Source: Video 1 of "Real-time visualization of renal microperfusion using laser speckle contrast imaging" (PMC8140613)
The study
The authors keep slaughterhouse pig kidneys alive outside the body on a machine that pumps warm (37°C), oxygenated, diluted pig blood through the renal artery, and test laser speckle contrast imaging as a way to monitor blood flow in the kidney cortex during several imposed changes in flow.

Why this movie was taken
It belongs to the local ischemia experiment. A balloon catheter placed in a branch of the renal artery is inflated to block it, then released (5 min or 15 min occlusion; which one is shown is not stated). One panel: a pseudo-colour perfusion map of the whole kidney, computed from the blurring of red (638 nm) laser speckle by moving red blood cells; no dye is used. No colour bar is visible; warm colours presumably mean more movement, blue less. Text labels naming the phase can appear at the lower right. Camera field about 19 × 14 cm, recorded at 3.125 frames/s; playback speed is not stated.

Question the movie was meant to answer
Does the perfusion map of the kidney surface change when the balloon is inflated and released, and if so where and how quickly?

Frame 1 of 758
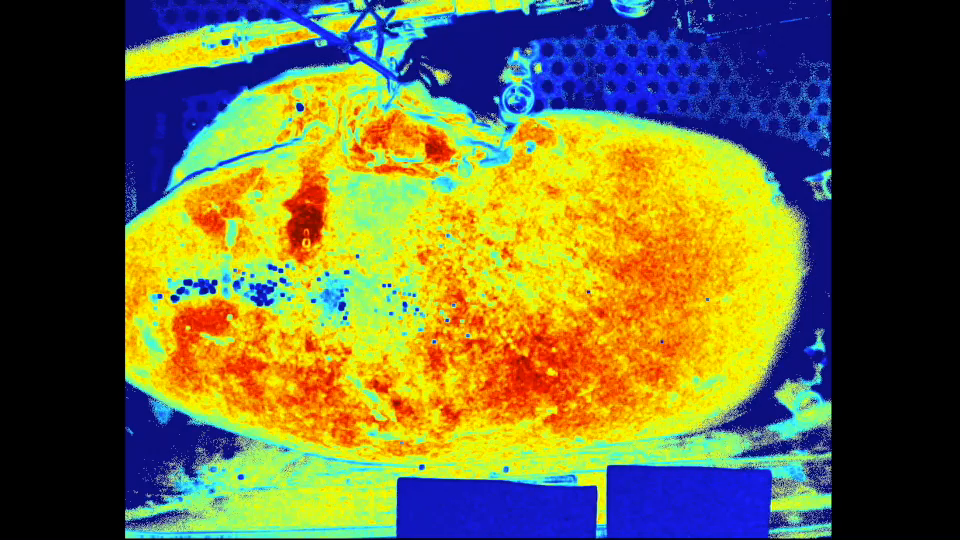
The kidney is being kept alive by warm, oxygenated, diluted blood pumped through its renal artery, and its whole cortical surface now appears perfused. The artery enters at the hilum, on the upper border beside the cannula and tubing, and divides into segmental, interlobar, arcuate and cortical radial arteries. These feed afferent arterioles, glomeruli and then peritubular capillaries. The map probably samples mainly red cells moving through the outermost cortical vessels, not the deeper medulla.

Renal arterial branches are known to be functional end arteries with few useful collaterals. Inflating a balloon in one branch should therefore starve a bounded territory while its neighbours keep flowing, and deflation will test whether that microcirculation refills.

No phase label is visible, but this looks like baseline: both poles give a high motion signal and no territory is silent. The cortex is patchy, with the strongest signal along the convex border and into the fully visible pole, and a weaker band running from the hilum across the middle. That patchiness could reflect uneven arteriolar resistance, but also capsule, surface curvature or lighting. The small signal-free spots in the other half are probably glare, not ischemia. Moist surroundings also give signal, so the values are relative, and change within each region will be the better evidence.

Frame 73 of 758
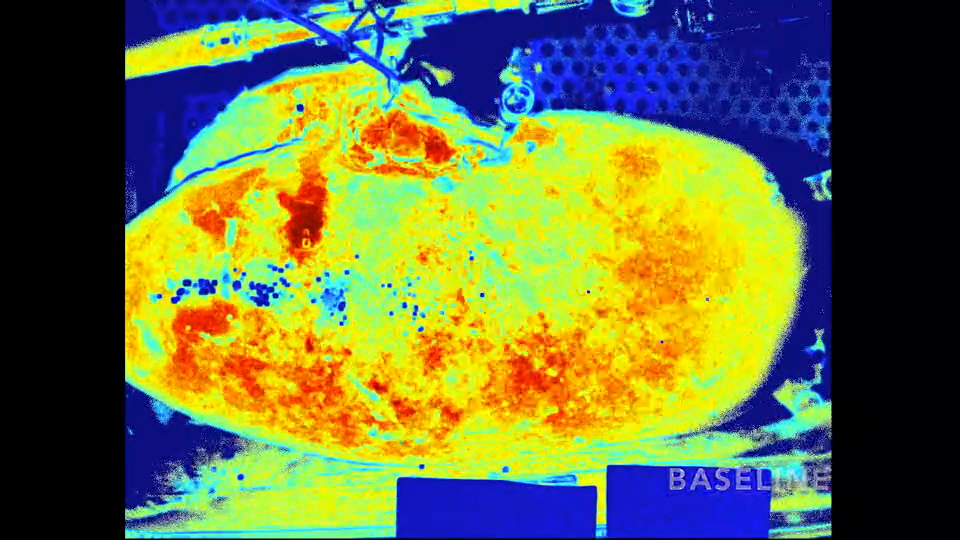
The kidney held a steady baseline through most of this interval, then red-cell motion began to fall in one part of the cortex. The "BASELINE" label confirms the first phase, and until about frame 71 each cortical region kept its own pattern, so the patchiness noted earlier is a stable feature rather than passing fluctuation.

Just before the fall, around frames 67-71, the tissue at the hilum and the moist surroundings gain signal while the cortex does not change. Bulk movement blurs speckle as moving red cells do, so this is probably the catheter being handled or its balloon inflated.

By frame 73, as the label fades, the central cortex from below the hilum into the fully visible half has lost motion signal. The signal also weakens toward that pole and along part of the convex border. The opposite half keeps its strong patches, which argues against a pump-wide pressure drop or a uniform lighting change.

A regional loss fits the balloon starting to narrow one arterial branch, lowering pressure in the afferent arterioles and capillaries downstream. No occlusion label is visible yet, and an edit may have shortened the transition, so its speed is uncertain. The remaining signal suggests flow is reduced, not stopped.

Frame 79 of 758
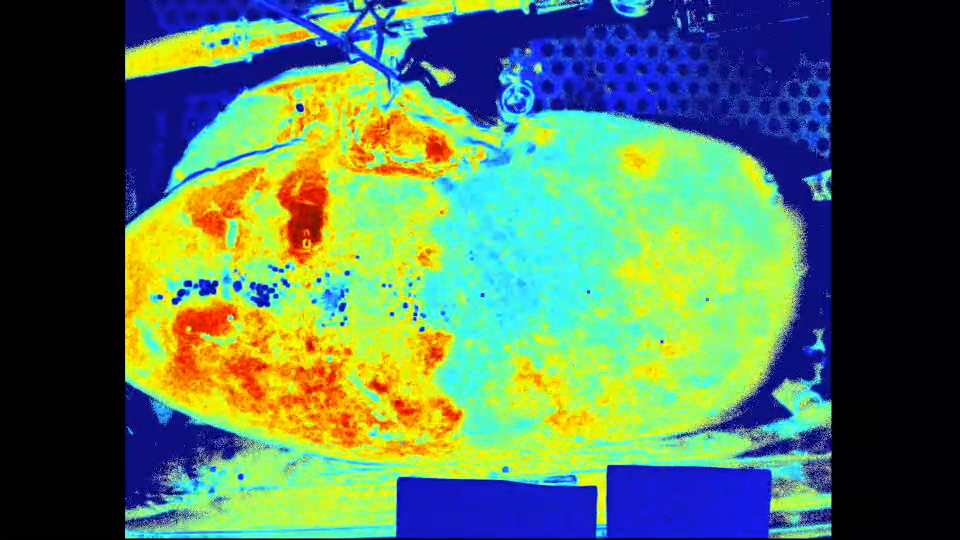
One arterial territory is now losing its inflow, and its edge has become sharp: an irregular border runs from the hilum to the convex side. Beyond it, red-cell motion falls progressively through the half with the fully visible pole, while cortex just across the border keeps its strong patches. This supports the end-artery arrangement: neighbouring microcirculations meet at a watershed, and the perfused side does not visibly rescue the other.

The signal drops lowest in the central band beside the border. The far pole and the formerly strongest patches weaken too but retain more motion, perhaps because they started higher, drain more slowly, or lie on other sub-branches. The strong hilar patch also dims slightly.

The stepwise fall over a few frames fits the balloon closing and pressure running down as distal vessels empty, though the unknown playback speed prevents timing it. Remaining signal could be residual flow, but also background tissue motion, so complete occlusion is not yet established.

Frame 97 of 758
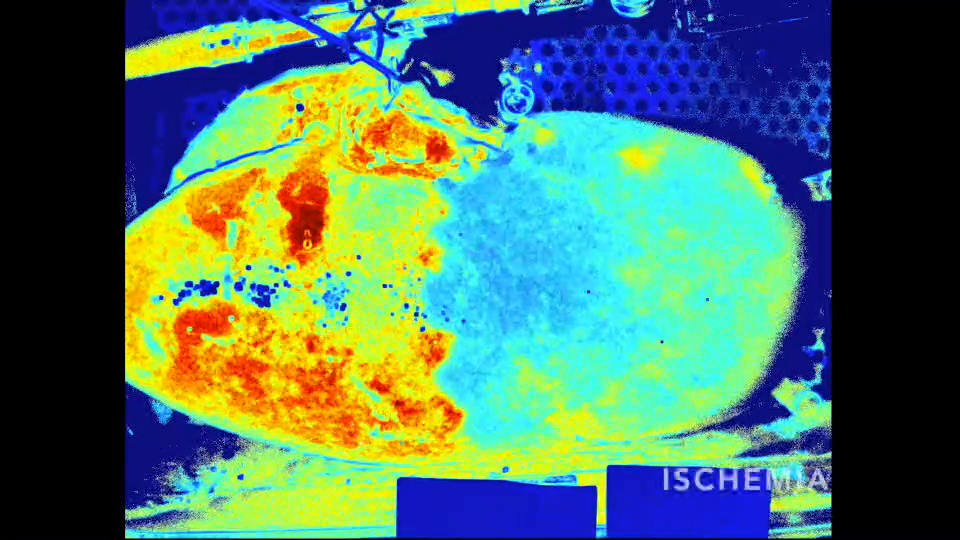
The blocked branch's territory is now in established ischemia, and the "ISCHEMIA" label confirms that the balloon is closed. Red-cell motion had already lost about three quarters of its eventual fall in the core by frame 79, and it now sinks ever more slowly. This decelerating loss fits an initial drop in inflow followed by run-off, as stored pressure in the distal arteries and capillaries drains toward the veins.

The kidney also visibly empties: the rim of the ischemic pole draws inward, by roughly 1 mm since baseline, while the background stays still. Loss of blood and probably of tubular fluid would lower turgor this way; in perfused pig kidneys, stiffness follows arterial pressure closely (PMC10665518).

The low-motion core spreads from the central band toward the pole, and most of the stronger patches there fade. The border with perfused cortex stays fixed, as expected of an anatomical watershed, and no inward refilling from collaterals is visible. The perfused half keeps its pattern, with no clear gain from diverted blood.

The territory remains uneven: the pole and a few spots near the hilar and convex edges hold more signal. Residual or capsular flow could explain this, but so could surface curvature or lighting. The map therefore shows severe regional hypoperfusion, not proven zero flow.

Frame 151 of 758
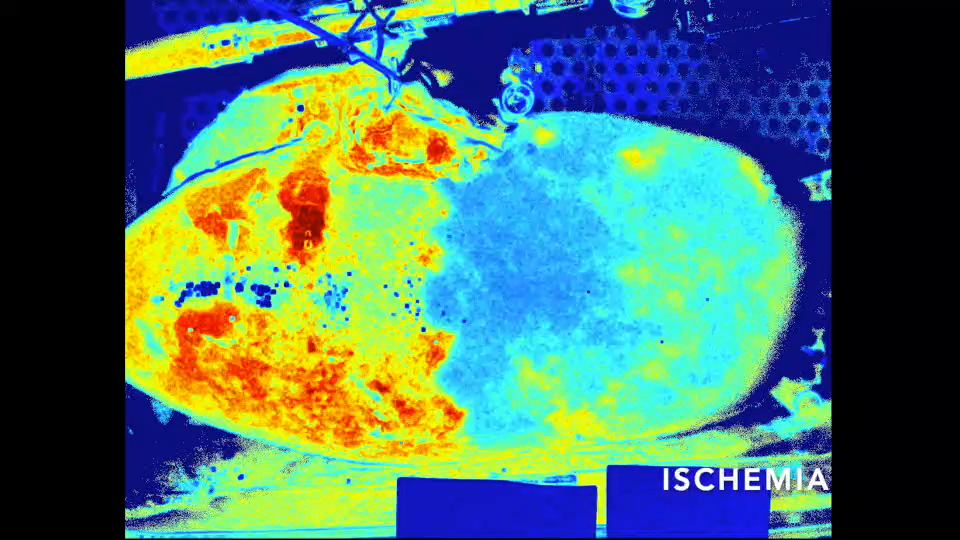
The occluded territory is now sinking slowly toward a low-flow plateau. After the steep early loss, red-cell motion drifts down only a little further: the low-motion core deepens and extends toward the hilar margin and the pole, while the polar cortex fades slightly and becomes mottled. The rim of the pole keeps drawing inward, by about 1.6 mm in all. The tissue is thus still losing volume, so the long tail probably reflects the last run-off, with arterioles and capillaries narrowing as they empty.

The watershed border does not move and the perfused half keeps its pattern, so this movie still shows no collateral rescue and no pump-wide drop. Several small patches near the hilar and convex edges, and along the polar rim, hold their signal while cortex around them declines. They may have capsular or leftover arterial supply, but a fixed optical offset is equally possible.

In warm kidneys, tubule cells are known to deplete oxygen and ATP within minutes of lost flow; this map cannot show that.

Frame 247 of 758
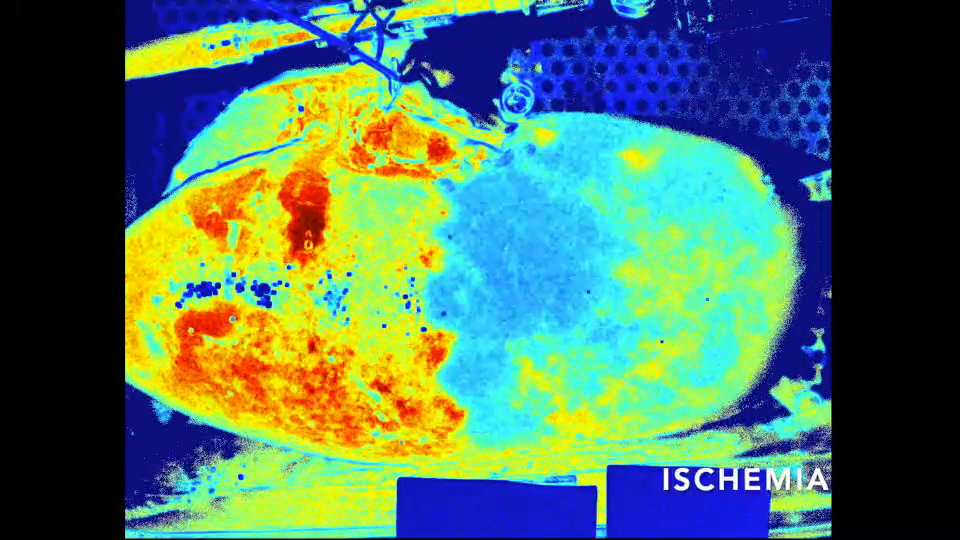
The occluded territory regains a little red-cell motion while the balloon is still labelled closed, so the slow decline described earlier was not its final state. Patches of higher signal gradually enlarge and join across the polar cortex and toward the convex side, and the low-motion core shrinks slightly on its polar side. The gain is small, but it persists from frame to frame while the perfused half does not change, which argues against a pump-wide rise.

The recovery appears away from the watershed, and cortex beside that border stays lowest. Red cells spilling across from the perfused neighbour would probably reach the border first. A slight leak past the balloon, or capsular or other small inputs, fits better, perhaps helped by arterioles dilating as their pressure and oxygen fall. Alternatively, deoxygenating blood absorbs more 638 nm light, and the surface is still settling as the pole shrinks; either could shift the reading without added flow. The continuing shrinkage shows that any trickle is too small to restore the territory's turgor, and reperfusion has not begun.

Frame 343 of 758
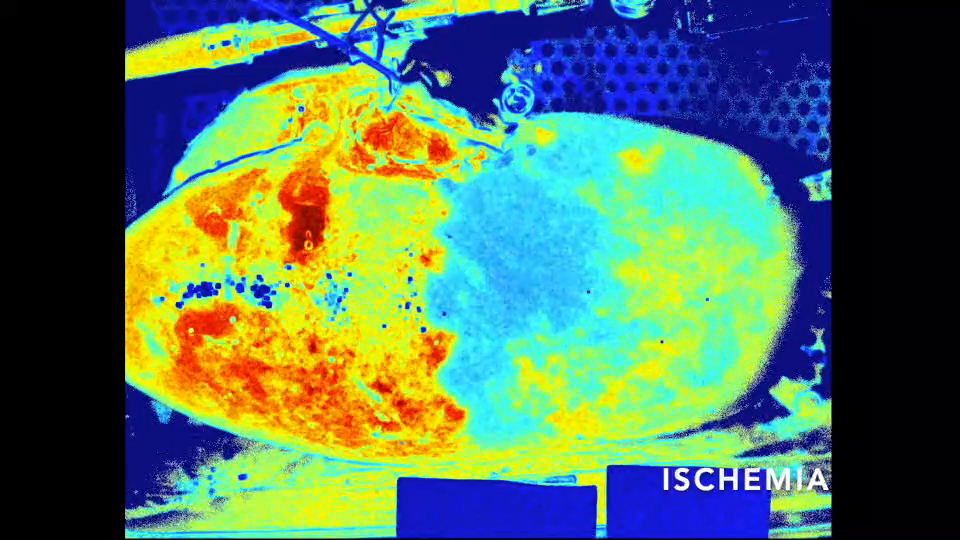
The occluded territory stays in severe, bounded ischemia without a convincing further gain of its own. Its polar patches and low-motion core hold nearly level until about frame 310, then both lighten slightly by 343. Over the same frames the never-occluded strip across the watershed rises by about as much, and the non-perfused surroundings rise a little too. A shared cause, such as an optical or vibration-related shift, explains this late step better than blood entering the blocked branch; a small rise in pump pressure may contribute.

The polar patches remain well above their level at frame 151, so the earlier regional gain has been kept. The core near the watershed shows nothing beyond the shared rise, and no refilling front crosses the border, which stays fixed. A trickle through capsular or leftover arterial inputs to the pole remains possible.

The rim of the pole has drawn inward by about 2.2 mm, very slowly now, so the territory is nearly as empty as its residual pressure allows. With the balloon still labelled closed, this is not reperfusion.

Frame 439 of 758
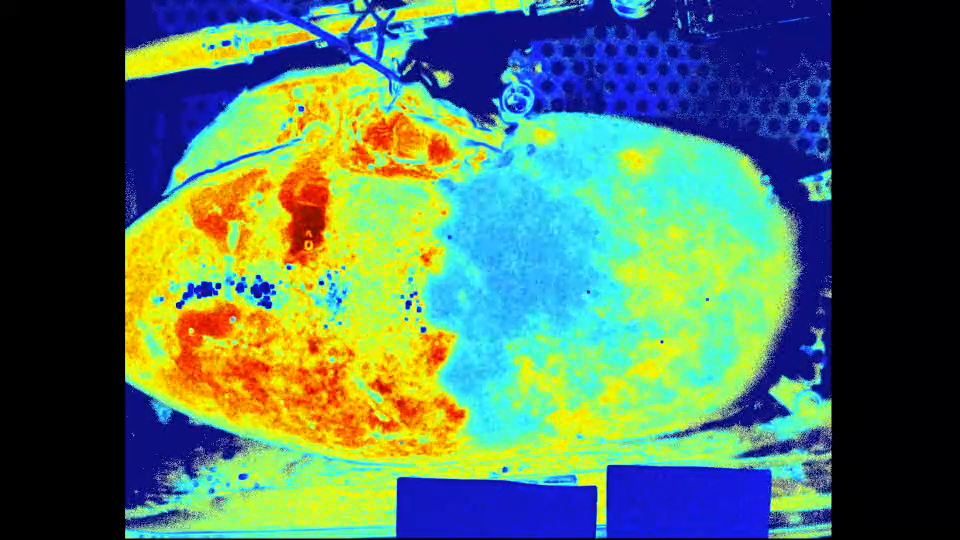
The occluded territory has settled into a plateau of low flow: its red-cell motion fluctuates but no longer climbs. The low-motion core lightens briefly around frame 391 and again around 411-413, then returns close to where it began, while the polar patches keep their pattern. The second lightening also appears across the watershed and in the surroundings, so it is probably a disturbance of the whole preparation rather than pulses of blood into the blocked branch. A steady balance between a small residual inflow and venous drainage would fit the plateau, but so would a constant background signal from tissue motion.

The "ISCHEMIA" label has gone by frame 439, so deflation may be near, yet no broad refilling has started. A small higher-signal spot inside the core, close to the watershed, has been there since early in the ischemia and has hardly changed, so it marks a fixed vessel or surface feature rather than returning flow. The watershed still holds, the perfused half shows no sustained change, and the pole remains drawn in, with no sign of refilling.

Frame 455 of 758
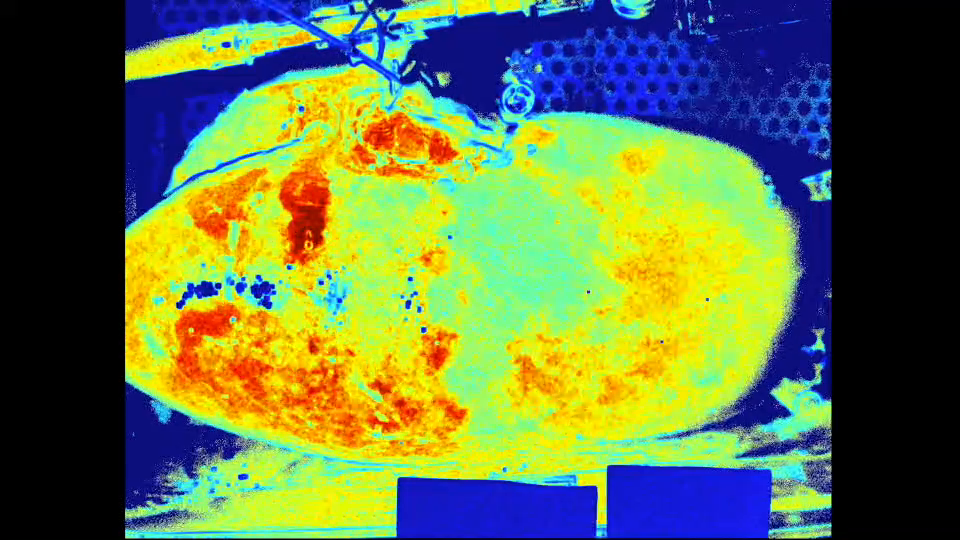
The blocked branch has reopened and its territory is refilling, which fits balloon deflation, although no phase label confirms it. Red-cell motion stays at the ischemic plateau through frame 450. It rises a little at 451-453, when the hilar tissue, the perfused strip and the non-perfused surroundings also brighten. Much as just before the occlusion, this probably includes movement from handling the catheter. By 455 those regions are falling back while the occluded territory climbs steeply, so this second step is true refilling. With playback speed unknown and a cut possible, its real speed is unclear.

The whole territory rises almost together: the former low-motion core gains signal while the polar and convex patches climb highest. No front crosses from the watershed, so blood is most likely returning through the branch's own arteries, restoring pressure in many cortical arterioles and capillaries at once. The core still lags, but it was also weaker than the convex and polar cortex at baseline.

The rim of the pole starts to move outward again at 455, a first sign that the emptied tissue is gaining volume. Restored motion shows microvascular patency, not tubule recovery.

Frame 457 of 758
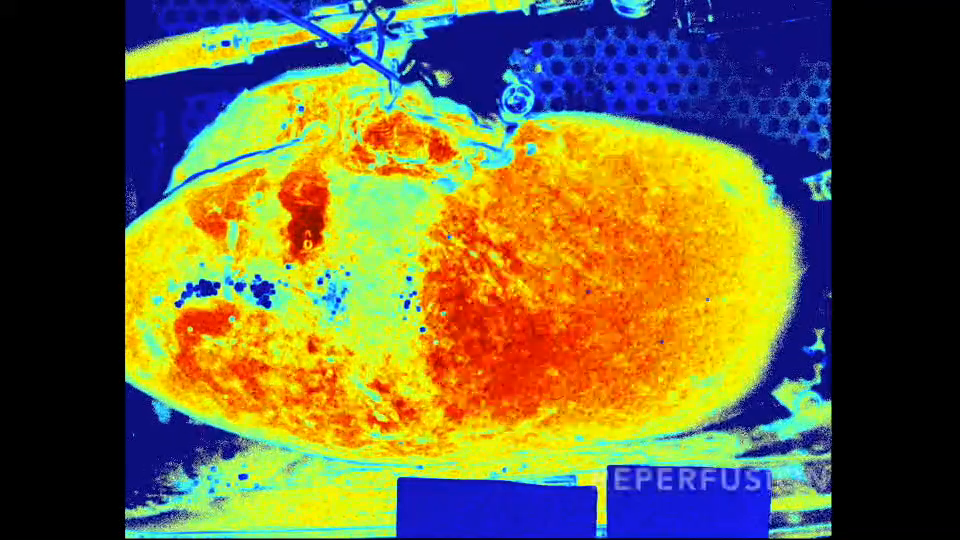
The reopened territory is now strongly reperfused, and the "REPERFUSION" label fading in supports balloon release. Red-cell motion rises abruptly between frames 455 and 457 across the whole territory, most of all in the former low-motion core. The core's lag has gone: cortex that was among the weaker parts of this territory at baseline now carries some of its strongest signal.

The core and convex side rise above their own baseline, while the polar patches only regain it. That overshoot suggests reactive hyperemia, which is known after renal artery occlusion in rats (PMC2670312). Arterioles probably relaxed while pressure, oxygen and tubuloglomerular feedback were low, so returning pressure meets little resistance. Returning oxygenated blood could also shift the optical reading.

The tissue refills more slowly than it flows: the pole has regained only about a third of the distance it drew in. The neighbouring perfused strip dims from its brief rise at 451-453 to slightly below its plateau, which gives no clear evidence that the reopened branch diverts pump flow. The strong signal also reaches slightly past the ischemic edge, into cortex that had kept much of its signal, so the two arterial supplies may overlap there. A cut could exaggerate the speed.

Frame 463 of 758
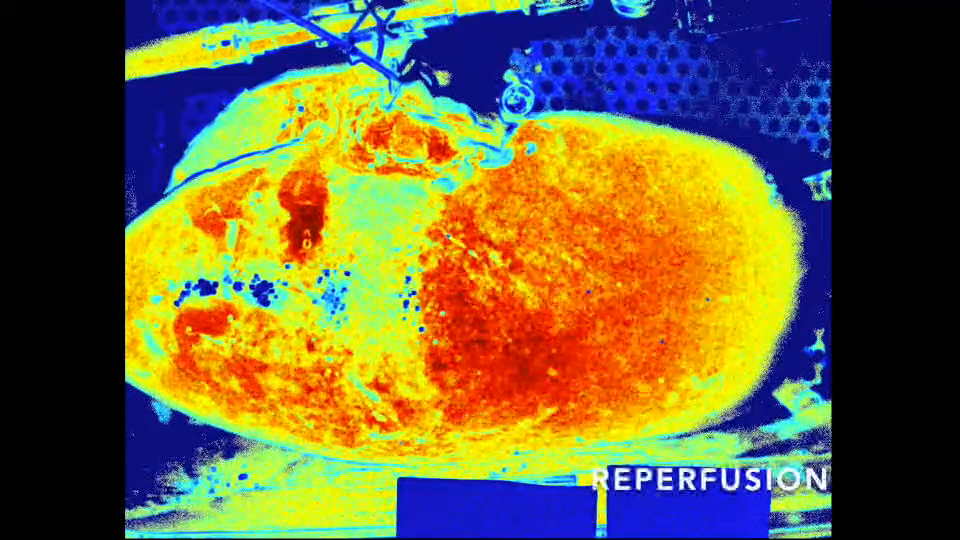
The reopened territory is still gaining red-cell motion, but much more slowly than in the jump at frames 455-457. The strongest zone, toward the convex side, intensifies and widens, and a smaller increase reaches mid-cortex and the polar patch. This two-phase recovery fits pressure returning almost at once through the reopened branch, followed by a slower fall in resistance as the remaining capillaries refill and relaxed arterioles stay wide. Reoxygenating blood could add an optical share to this slower rise.

The whole pole swells back as this happens: its rim has recovered more than half of the distance lost during ischemia, so blood and probably filtrate are re-expanding the tissue. Flow thus overshoots before volume has returned.

The watershed keeps its place. Most of the territory now exceeds its own baseline, above all the core beside the border, while the adjacent perfused strip is back near its own baseline. That difference confines the hyperemia to one arterial tree and argues against strong diversion of pump flow. The polar rim remains lower, as it was at baseline, probably because of surface curvature. No decline from the overshoot is visible yet.

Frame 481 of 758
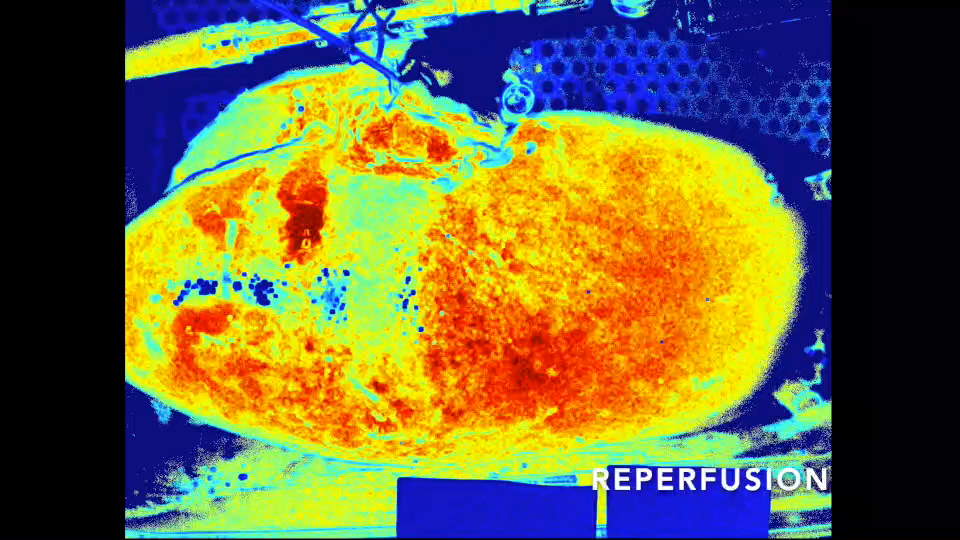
The reopened territory has passed its peak, and its hyperemia is beginning to subside. Red-cell motion stays high until about frame 467, then falls unevenly: it dips by 473, partly steadies, and is lowest at 481. The former low-motion core and the cortex beside the watershed lose most, the convex focus stays strongest, and the polar patch hardly changes. The cortex that overshot most is thus giving up its excess first. This fits arterioles regaining tone, through a myogenic response to restored pressure, washout of dilator metabolites and perhaps returning tubuloglomerular feedback. The mottling that emerges between hilum and mid-cortex resembles baseline, so it may be the normal pattern reappearing as the excess fades.

The neighbouring perfused strip only fluctuates around its baseline level. The dips at 473 and 481 are partly shared with it, so a small optical or pump fluctuation contributes, but the larger decline is confined to the reopened side.

The rim of the pole keeps moving outward while flow falls, so the tissue is still regaining volume as arteriolar tone returns. The territory remains well perfused, with no sign of re-occlusion.

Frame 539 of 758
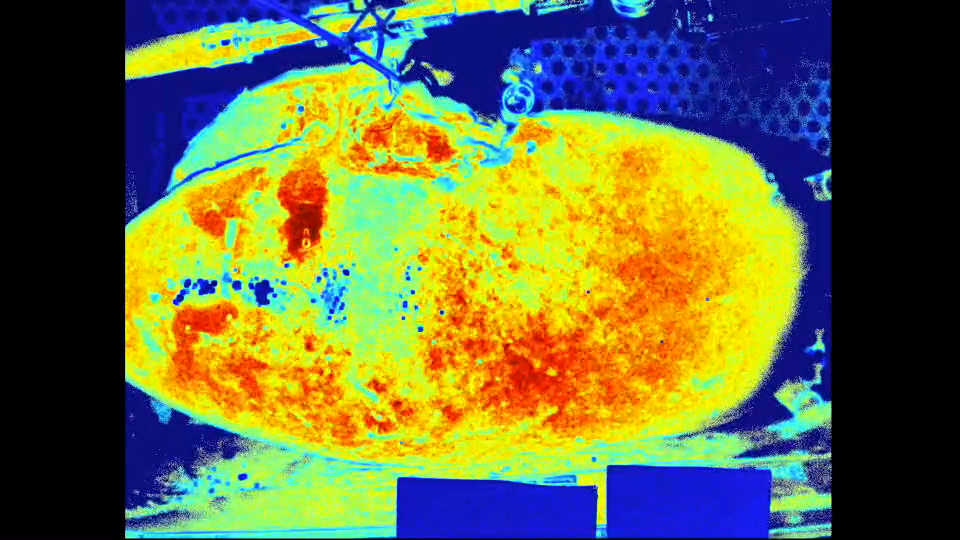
The reopened territory continues to settle from its hyperemia toward a pattern resembling baseline. By about frame 501 the core has lost roughly 70% of its excess, and red-cell motion then stays almost level until 537, still slightly above baseline. The mottled, lower-flow cortex extends from the hilum into mid-cortex, while the convex focus and a patch toward the pole stay strong, much as before the occlusion. Each region's resting arteriolar resistance is probably being restored as tone returns and dilator metabolites wash out.

Cortex beside the watershed loses more of its excess than the convex focus, which was already strong at baseline; its lead over the perfused strip is therefore not evidence of slow local recovery.

The sharp fall at frame 539 appears in the perfused strip, the hilar tissue and the surroundings as well, so it is probably a pump, optical or vibration-related shift. The earlier decline is regional. The pole has almost regained its baseline outline, so the territory's blood and fluid volume has largely returned. Nothing resembles the bounded collapse of occlusion, so the branch remains open, although the "REPERFUSION" label has gone.

